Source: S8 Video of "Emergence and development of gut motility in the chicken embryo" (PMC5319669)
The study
The authors dissect the lower digestive tract from chicken embryos at days E5 to E9, film its wall movements by time-lapse, and ask how gut motility arises and which cells and ions it depends on.

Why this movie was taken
It belongs to the drug tests. One isolated E9 gut, with mesentery removed, is filmed first in control medium, then with tetrodotoxin (TTX, 1 µM, a sodium channel blocker used to test for a role of neurons), then with cobalt chloride (CoCl2, 1 mM, a calcium channel blocker). Labels in the frames mark the treatment; CC means caecal appendix. The other segments studied are hindgut, ileum and jejunum. E9 guts rested on a porous membrane in contact with DMEM at 37.5°C. Single greyscale view through a low-magnification stereomicroscope; no fluorescent marker, so grey level reflects light passing through the tissue. Stated rate 8 s per frame; the printed clock runs from 00:00:00 to 02:59:12 (h:min:sec). Scale bar 1000 µm.

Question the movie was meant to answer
Do TTX and CoCl2 change the movements or shape of the E9 gut, and if so, where and when?

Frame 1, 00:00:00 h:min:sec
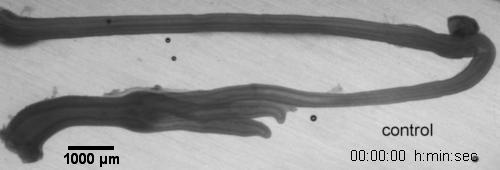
This is the lower digestive tract of an E9 chick embryo, still in drug-free medium. The thick hindgut meets the slimmer ileum where two finger-like caecal appendices branch off and lie alongside it. The ileum leads to the bend, where a dark stump is probably the remnant of the yolk stalk, and the jejunum forms the other limb.

In each segment an epithelial tube is wrapped in mesenchyme. From other work, a ring of circular smooth muscle has differentiated by this age, whereas longitudinal muscle and interstitial pacemaker cells mature later. Neural crest cells have colonised most or all of the gut, but their circuits are immature. Circular muscle shortens when calcium enters its cells, and a constriction can travel if excitation spreads from cell to cell. TTX will test whether this requires sodium-dependent nerve spikes, and cobalt whether it requires calcium entry. Removal of the mesentery frees the gut to change shape.

The tube now looks relaxed or only mildly toned: its calibre changes smoothly along the jejunum and ileum, with no deep ring of constriction, and lengthwise bands of differing light transmission mark its layered wall and lumen. One frame cannot show whether shallow waves are passing, so this serves as the shape baseline.

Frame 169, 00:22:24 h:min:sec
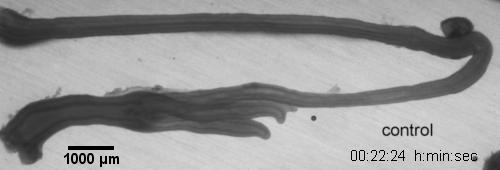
Circular muscle in the drug-free gut contracts as narrow rings that travel along the tube, while the gut largely keeps its shape. The views here are minutes apart, but the authors' faster film of this same period (4 s apart) resolves the rings. Each point in the ileum and jejunum is squeezed roughly once a minute, by about 20 µm of width in the ileum, and rings move at about 18-25 µm/s. During the first nine minutes most ileal rings run from the bend toward the caeca; later they start at sites within the ileum and spread both ways, as jejunal rings do throughout. Such bidirectional waves are typical of chick gut at E8 to E12 (PMC8874353). The hindgut and the caecal walls also ripple.

The pale ileal pockets, one beside the caecal tips near 3.5 min and two farther toward the bend near 15 min, therefore lie between rings. They are probably lumen filled with fluid that the rings push ahead of them.

The bend and its stump have shifted toward the jejunum's far end by roughly 70 and 110 µm, while the caeca stay nearly in place. Tone, tissue recoil or sliding on the membrane could do this. Because it happens before any drug, similar small shifts later should not be credited to TTX.

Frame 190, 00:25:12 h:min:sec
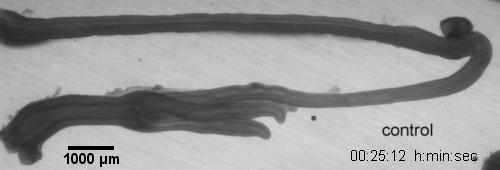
Travelling rings of circular contraction explain the coming and going of ileal fluid in the drug-free gut. Partway to the bend a pale pocket opens by 22:48, dims over the next minute, and is distinct again at about the same level by 24:24. In the authors' faster film of this period, rings converge on this stretch from both sides, and the lumen is brightest just before they meet, at about 23 and again at about 24 min. Fluid is probably trapped between the two rings and squeezed out as they collide. The pocket thus marks a place where waves meet, and it can refill with each pair of waves.

The small notches that come and go along the outer ileal wall near the bend are the same rings seen in profile. Views 24 s apart let a ring move more than 400 µm between them, which is why single notches cannot be matched here.

The hindgut beside the caecal junction ends slightly narrower, as expected of a passing ring. The bend and stump hold their place, so this activity needs no overall shortening. Recurrent waves with stable gut shape are therefore the baseline for TTX.

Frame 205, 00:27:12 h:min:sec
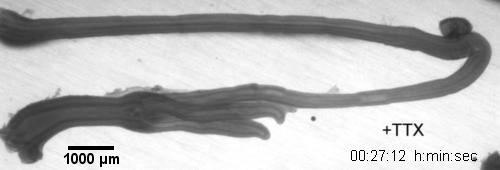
The gut stays active in its first minute or so under TTX, so there is no immediate arrest. In the ileum, between the caecal tips and the bend, a pale pocket is present by 26:00, indistinct at 26:24, and seen again at 26:48. By 27:12 a clear one lies a few hundred micrometres nearer the caeca. Circular muscle is probably still squeezing fluid along the lumen, perhaps toward the caeca, although these could be separate pockets rather than one travelling. Shallow undulations also still come and go along the hindgut and jejunal walls.

This is the first hint that constrictions do not need sodium-dependent nerve spikes, as expected if calcium entry into muscle drives them. It is weak evidence so early, because the toxin may not yet have fully reached the neurons inside the wall. The bend, stump and caeca hold their places, so TTX has caused no visible change in overall shape. The hindgut's paler core coincides with brighter illumination and should not be read as dilation.

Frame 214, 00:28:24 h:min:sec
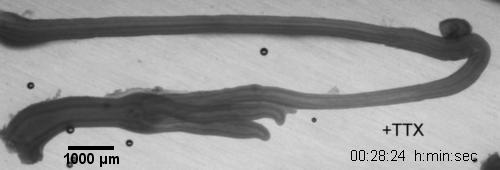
About two minutes into TTX, circular muscle is still reshaping the ileal lumen. The long pale pocket between the caecal tips and the bend shrinks to a short bead at nearly the same level by 27:36 and is no longer distinct by 28:00. Muscle on either side probably closes in and squeezes the remaining fluid away. The pocket shortens in place, which gives no support to my earlier suggestion of travel toward the caeca. It was already shorter before the lighting dimmed, so the dimming cannot explain that step, although it may help hide the final remnant.

The hindgut wall and inner bands become slightly wavier by 28:00 and smoother at 28:24, consistent with a weak constriction that relaxes. Faint steps on the jejunal wall also change, but cannot be matched into a wave.

Persistent activity favours muscle-driven contraction over a need for nerve spikes, though TTX penetration remains uncertain. Overall gut shape is unchanged.

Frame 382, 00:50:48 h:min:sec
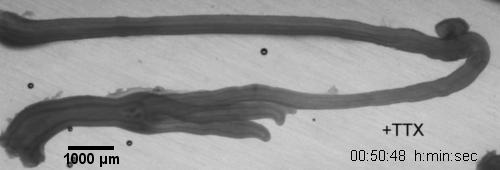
Circular muscle is still working the gut wall after more than 20 minutes in TTX, long enough that slow toxin penetration becomes a less convincing explanation for the persistent movement. In the ileum, pale pockets open near the caecal tips and partway to the bend at 32:00. A pocket reappears at nearly the second level at 47:12, and none is distinct by 50:48. The hindgut shows a shallow indentation near the caecal junction at 32:00 that later smooths, and the caecal walls keep moving as much as before.

TTX changes neither the crowding nor the depth of the rings. Each millimetre of gut carries about 0.8-0.9 of them in the ileum and 0.9-1.1 in the jejunum (about 0.85 in both before TTX), and ileal rings still narrow the tube by about 20 µm. This supports contractions generated within the muscle, without sodium-dependent nerve spikes. A change in where waves start could still be missed: in older, E12 jejunum TTX shifts wave origins (PMC8874353).

Overall gut shape is retained. The stump leans slightly farther toward the jejunum, by under 100 µm, while the bend barely moves. This resembles the pre-drug drift, so I would not credit it to TTX.

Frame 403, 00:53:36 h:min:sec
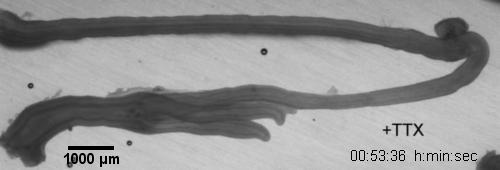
After more than 25 minutes in TTX, circular muscle keeps producing shallow, local constrictions in several segments. In the hindgut's curved part, the outer wall develops a slight step by 51:36, is smooth again at 52:24, and is faintly wavy at 53:36 as its inner bands also shift. The jejunal wall also changes: small undulations appear on the side facing the ileum at 52:48, and several shallow ripples line the opposite wall by 53:36. Toward the bend, the ileum's outer notches give way to a more angular outline, with the tube slightly narrower on the caecal side.

The walls of jejunum, ileum, hindgut and caeca move with about the same amplitude late in TTX as in drug-free medium, so the activity has not faded with exposure. This further supports waves generated in the muscle, without sodium-dependent nerve spikes. I cannot follow one ripple from view to view, because rings at control speed would move several hundred micrometres between views, so wave direction under TTX remains open. The bend, stump and caeca hold their places, so TTX has still not visibly altered overall gut shape.

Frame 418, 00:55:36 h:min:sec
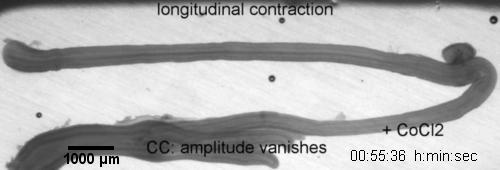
Circular muscle is still reshaping the ileal lumen as cobalt begins to act, so blocking calcium channels has not yet stopped it everywhere. At 54:48, the first view labelled CoCl2, a compact pale pocket lies in the ileum just on the caecal side of the bend. By 55:12 only a faint, longer pale stretch remains, a few hundred micrometres nearer the caeca, and at 55:36 no pocket is distinct. Fluid was probably squeezed along and spread out, though two separate pockets are possible. Cobalt probably needs time to reach muscle inside the wall.

The authors' captions announce longitudinal contraction and vanishing caecal movement, but neither is evident yet. By 55:36 gut and surrounding debris have moved together by about 600 µm, so this is displacement of the preparation, not shortening: the spacing of stump, bend and caecal tip is essentially kept. Part of the hindgut is now out of view, and later length changes should be measured from this new position.

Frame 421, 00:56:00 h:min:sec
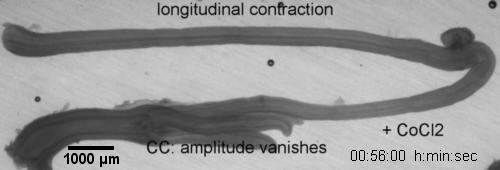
About 80 s after the first cobalt-labelled view, the gut shows no clear shortening or change in calibre, so any longitudinal contraction has yet to begin or is too small to detect. Gut and nearby debris have moved together by about 350 µm, bringing more of the hindgut's curve back into view. This is again displacement of the preparation.

Circular muscle is still contracting in the ileum beside the bend. Shallow steps face each other on its two walls there, and the tube is slightly narrower on the caecal side of the inner pair, as a ring of contraction would leave it. No distinct pale pocket is seen, but rings also passed without a clear pocket before cobalt, and dimmer lighting could hide a faint one. Loss of calcium entry is therefore not demonstrated. A hooked caecal tip is now visible, but the caption covered that area before, so I would not call it newly bent, and loss of caecal movement cannot be judged here.

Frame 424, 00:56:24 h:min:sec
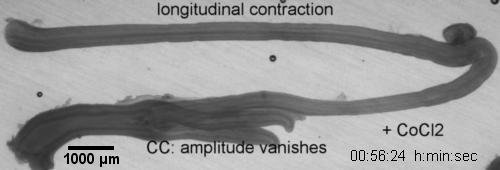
Circular muscle in the ileum is plainly contracting under cobalt. Just on the caecal side of the bend the tube carries steps on both walls, with a small pale stretch of lumen between them, the same picture that rings and trapped fluid gave before the drug. Some calcium signal is therefore still driving the muscle here, either because cobalt has not yet reached it in full or because the block is incomplete.

The gut keeps its length and calibre. From the stump and bend to the far end of the jejunum, spacing is nearly preserved. Gut and loose debris have shifted together by roughly 110 µm, less than in the preceding interval, so the preparation appears to be settling after its displacement, which may have come from adding the drug. No longitudinal contraction can be read from this.

The second caecal tip now clears more of the caption because the gut has shifted; neither caecum has clearly bent. Fading caecal movement would need several steady views to demonstrate.

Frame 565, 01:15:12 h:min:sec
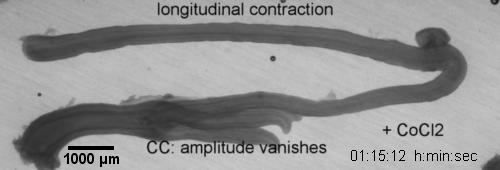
The jejunum and ileum shorten under cobalt while their circular muscle keeps contracting. The jejunum's far end and the bend draw toward each other by about 1000 µm, or roughly 9-10% of that limb, while nearby debris stays put. The ileum between caecal tips and bend loses about 14%; the hindgut changes much less. Shortening starts gently, is fastest between about 59:36 and 1:02:48, then continues more slowly, and the ileum thickens from about 310 to 360 µm.

Rings still pass along both segments as often and as deep as before cobalt, about 20 µm in the ileum. The pale ileal pockets fade by about 1:12, so their loss means a closed or thicker-walled lumen, not arrest. The caeca behave differently: the caecal walls lining the gap between their tips now fluctuate by only about 1.5 µm, against 3-5 µm in control. This fits the caption that caecal amplitude vanishes.

What shortens the gut is not shown. Longitudinal muscle is barely distinguishable in chick intestine even at E12.5 (PMC12680748), so it is an unlikely engine. Resting tone between rings may have fallen, letting the wall recoil into a shorter, wider tube; toxic injury is also possible. Simple shrinkage fits poorly with the thickening.

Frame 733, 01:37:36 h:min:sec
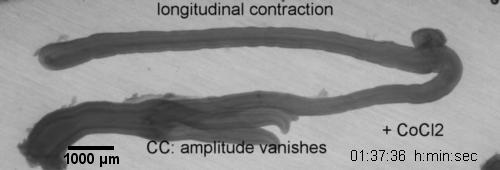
The gut keeps shortening under cobalt, more slowly than before, and its waves continue. The jejunum's far end and the bend approach by another 450 µm or so (about 4% in 22 minutes, roughly half the preceding rate), mostly because the far end draws in. That end also swings toward the hindgut by about 200-300 µm, so part of the change is curving. The ileum shortens by only a percent or so, and the caecal tips stay nearly fixed. Such slow creep fits a wall settling toward a new resting length, though toxicity is still possible.

Rings of circular contraction line both limbs. In the ileum they are as deep as in drug-free medium, about 22 µm, and more closely spaced (1.3-1.6 per millimetre against about 0.85). From about 1:15 on, most run from the caecal side toward the bend at probably 7-9 µm/s, less than half the control speed. A slower spread of excitation between muscle cells would pack the rings closer. In the jejunum the steps that appear, smooth and return near the far end belong to the same activity. The caecal walls stay quiet, so cobalt's suppression is clear in the caeca but not in the small intestine.

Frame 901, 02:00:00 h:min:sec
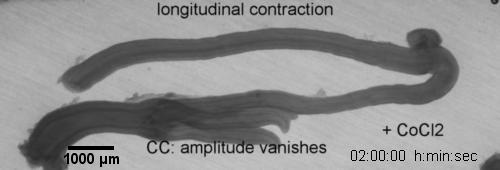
The jejunum keeps shortening under cobalt, and bending now becomes prominent. Its far end draws in steadily and swings toward the hindgut by 500-600 µm, giving the limb a shallow S shape. End and bend approach by about 600 µm; followed along its curve, the limb loses about 450-500 µm (5%), so most of this is true shortening and only the rest is curvature. One side of the wall may be shortening more than the other, or friction with the membrane may make the limb buckle. The ileum loses about 2% at most.

Circular contraction survives in both limbs. Jejunal steps about 1 mm from the far end smooth by 1:41:12, are clear at 1:48:48, gone at 1:52:24, back at 1:56:24 and softened again by 2:00:00. In the ileum, trains of rings about 20 µm deep start near the caecal side and travel to the bend at about 7 µm/s, one following another roughly every 1.2 min. From about 1:48 similar trains run along the jejunum toward the bend at about 10 µm/s. This regular, slow propagation suggests that excitation still passes from cell to cell, and that calcium entry is incompletely blocked or internal stores contribute. The caecal walls remain quiet.

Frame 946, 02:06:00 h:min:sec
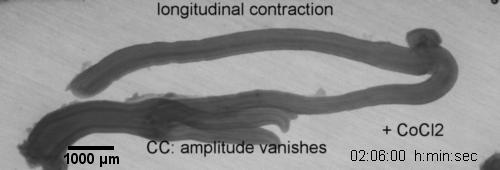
Jejunal and ileal circular muscle is still contracting more than an hour into cobalt, on top of a slow, continuing deformation. The jejunal wall toward the far end carries paired steps on both sides by 2:02:00, and is smoother by 2:04:00, with steps then lying elsewhere along the limb. Steps on opposite walls that appear and release within two minutes fit ring-like constrictions better than passive wrinkles. Nearly every view holds several such rings. A fresh set at 2:05:12 is followed at 2:06:00 by steps several hundred micrometres closer to the cut end. Near that end I cannot tell a ring that moved outward from a new one.

The ileum is just as active: rings enter from the caecal side about every 1.5 min and run toward the bend at about 7 µm/s. Some calcium entry or store release therefore probably persists in both segments.

The jejunum's far end draws in by about 170 µm and swings about 120 µm toward the hindgut, close to the preceding rate, while bend and nearby debris stay put. Bending and true shortening remain mixed. Only the caeca lack comparable activity, so cobalt's suppression is local to them.

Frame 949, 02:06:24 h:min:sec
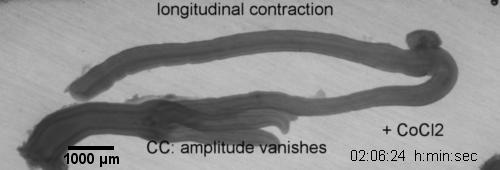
Circular muscle near the jejunum's far end is still contracting under cobalt, and the constricted stretch is now larger and sharper than 24 s ago. On the wall facing the hindgut, the step seen at 2:06:00 stays within a few tens of micrometres of its place but deepens. A second notch opens about 300 µm nearer the bend, and the opposite wall also becomes more stepped.

Two readings fit. Muscle rings may be firing locally, one after another. Or a ring has moved inward by about 300 µm while a new one takes its place, which would match the roughly 10 µm/s at which rings farther along this limb have been travelling toward the bend. One interval cannot separate them, but propagation elsewhere in the limb argues against a general loss of coordination.

The gut and debris shift together by about 35 µm, so the end's apparent approach to the hindgut is not new bending. The ileum's rings advance toward the bend in the usual way, and the caeca show no clear change.

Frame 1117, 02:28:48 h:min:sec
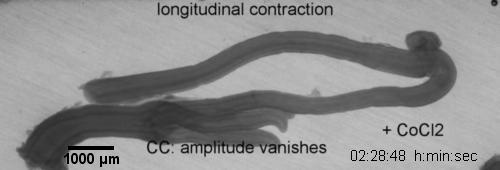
The jejunum keeps shortening under cobalt. Its far end draws in by roughly 350-400 µm while the bend, stump and debris stay in place. This time the loss probably comes from the tube itself, about 4-5% along its length, because its overall curvature has been redistributed more than increased. The arch near the far end unbends as that stretch swings several hundred micrometres toward the hindgut, fastest up to about 2:14. By 2:25 it lies straight along the hindgut and has nearly stopped turning, while the neighbouring stretch keeps swinging. Contact or adhesion with the hindgut may now hold the end, making the remaining shortening deepen the S.

The waves are becoming rarer. Jejunal rings run toward the bend at about 10 µm/s until about 2:14, then thin out as the number present per millimetre falls from about 0.7 to 0.55. In the ileum, trains from the caecal side still reach the middle of the segment every 1.5 min or so until about 2:18, then every 2-3 min, and some collide with rings coming from the bend. Their speed, about 7-8 µm/s, and depth, over 20 µm, hold. Initiation is therefore failing before contraction itself, perhaps because falling calcium entry slows the pacing or the tissue is being slowly poisoned. The caeca remain quiet.

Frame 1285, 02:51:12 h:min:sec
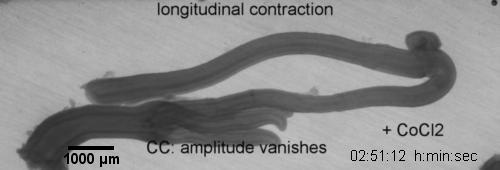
The jejunum has almost stopped shortening, about two hours into cobalt. The distance from its far end to the bend changes by only a few tens of micrometres in 22 minutes. The middle stretch settles roughly 50 µm toward the ileum, a remnant of the earlier swing. This plateau fits a wall that has nearly reached a new resting length, though contact with the hindgut may also hold the end.

Circular muscle still contracts, but much less often. The lone jejunal kink at 2:28:48 is gone by 2:32:24, so a contraction now looks likelier than the lasting fold I allowed. Small steps roughen the same sloping stretch at 2:36:24, smooth by 2:40:00, line both walls at 2:43:36, and have relaxed by 2:47:36. Overall the jejunum is now squeezed at any one point only about once in 4-5 min, and less often toward the end.

The ileum is squeezed about once in 3 min. Rings start near the caecal side, near the bend or between them, cross the tube at about 7-9 µm/s, and disappear where two meet, as at about 2:33. Each is as deep as in drug-free medium, so the muscle is alive and can shorten fully; what has dwindled is the number of waves started. The caeca keep their shape and stay quiet.

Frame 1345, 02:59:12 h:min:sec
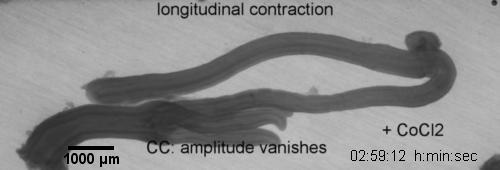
Circular muscle in the ileum still sends full waves at the end of the film, two hours into cobalt. One ring leaves the middle of the caecal half at about 2:51, runs toward the bend at about 8 µm/s, and meets a ring coming from the bend at about 2:54. Another pair repeats this four minutes later, meeting at nearly the same level by about 2:58. The wall there is smooth at 2:52:24, stepped on both sides at 2:54:00, smooth at 2:55:12, stepped again at 2:58:00 and relaxed by 2:59:12, so these steps mark the collisions. In drug-free medium waves passed roughly once a minute and about twice as fast. Calcium entry or store release therefore persists, but waves start less often and spread more slowly. The jejunum is quieter still, with occasional rings.

Overall gut length and shape hold, and the caeca change little, so the shortening has reached its plateau. TTX left activity and shape visibly intact, whereas cobalt was followed by lasting shortening, thickening and bending, early loss of caecal movement, and a late thinning-out of waves elsewhere. This supports muscle-generated motility, but with no washout, reversibility and toxicity remain untested.

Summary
The E9 chick gut is an epithelial tube wrapped in mesenchyme, with circular muscle known from other work. In control medium (to about 25 min), rings of contraction travelled along it roughly once a minute at about 18-25 µm/s, as the authors' faster film of the same period shows, while the gut kept its shape. Pale ileal pockets were fluid held between rings. Similar activity continued under TTX until about 54 min.

After cobalt (first labelled view 54:48), the preparation was displaced but did not at first shorten. Clear shortening came later, fastest between about 59:36 and 1:02:48. By the end the jejunum had lost about 22% of its length and the ileum about 16%, while the ileum widened by about 30%; the hindgut changed little. The jejunum also curved into an S, and shortening almost stopped after about 2:29. Caecal movement faded early. Rings in the ileum and jejunum continued at full depth for more than an hour, slower and mostly running toward the bend in the ileum, and became rare only after about 2:10. The cause of shortening is not shown: lost resting tone with elastic recoil is one possibility, toxicity another.

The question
TTX changed neither gut shape nor contraction depth or spacing: the ileum carried about 0.85 rings per millimetre before TTX and 0.8-0.9 in it (compare 00:00-25:12 with 28:24-53:36). Constrictions therefore probably do not need sodium-dependent nerve spikes, although wave origin and direction could not be read at this frame spacing.

Cobalt acted in three ways: shortening of jejunum and ileum (compare 56:24, 2:06:00 and 2:59:12); near-loss of caecal wall movement, from 3-5 µm to about 1.5 µm, from the first steady views after 56:24, as the caption says, though that caption hides part of one caecum; and slowing and late thinning-out of waves elsewhere. It did not abolish them. Without washout or a cobalt-only gut, calcium block cannot be separated from toxicity or TTX pretreatment.

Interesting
1. Waves persisted for two hours in cobalt at full depth but at less than half the control speed (about 7-9 µm/s in the ileum, for example 1:50-2:15 and 2:51-2:58). In mouse midgut, nifedipine abolishes such calcium waves at once (PMC11458798). Cobalt may have been partly bound by the medium, or stores may sustain the waves. Good confidence in the waves, low in the cause. Test: cobalt dose series and nifedipine with calcium imaging.

2. The caeca fell quiet while the intestine kept contracting. Caecal tips gain circular muscle last, from E8.5 (PMC12680748), so immature muscle may be more sensitive. Moderate confidence, because of the caption. Test: the same drugs at E11.

3. Gut shortened and thickened while rings continued, and longitudinal muscle is barely present even at E12.5 (PMC12680748). Falling resting tone may matter, but in the authors' calcium-free E8 gut I saw no clear ileal shortening. Low confidence. Test: length and force in floating segments, with washout.

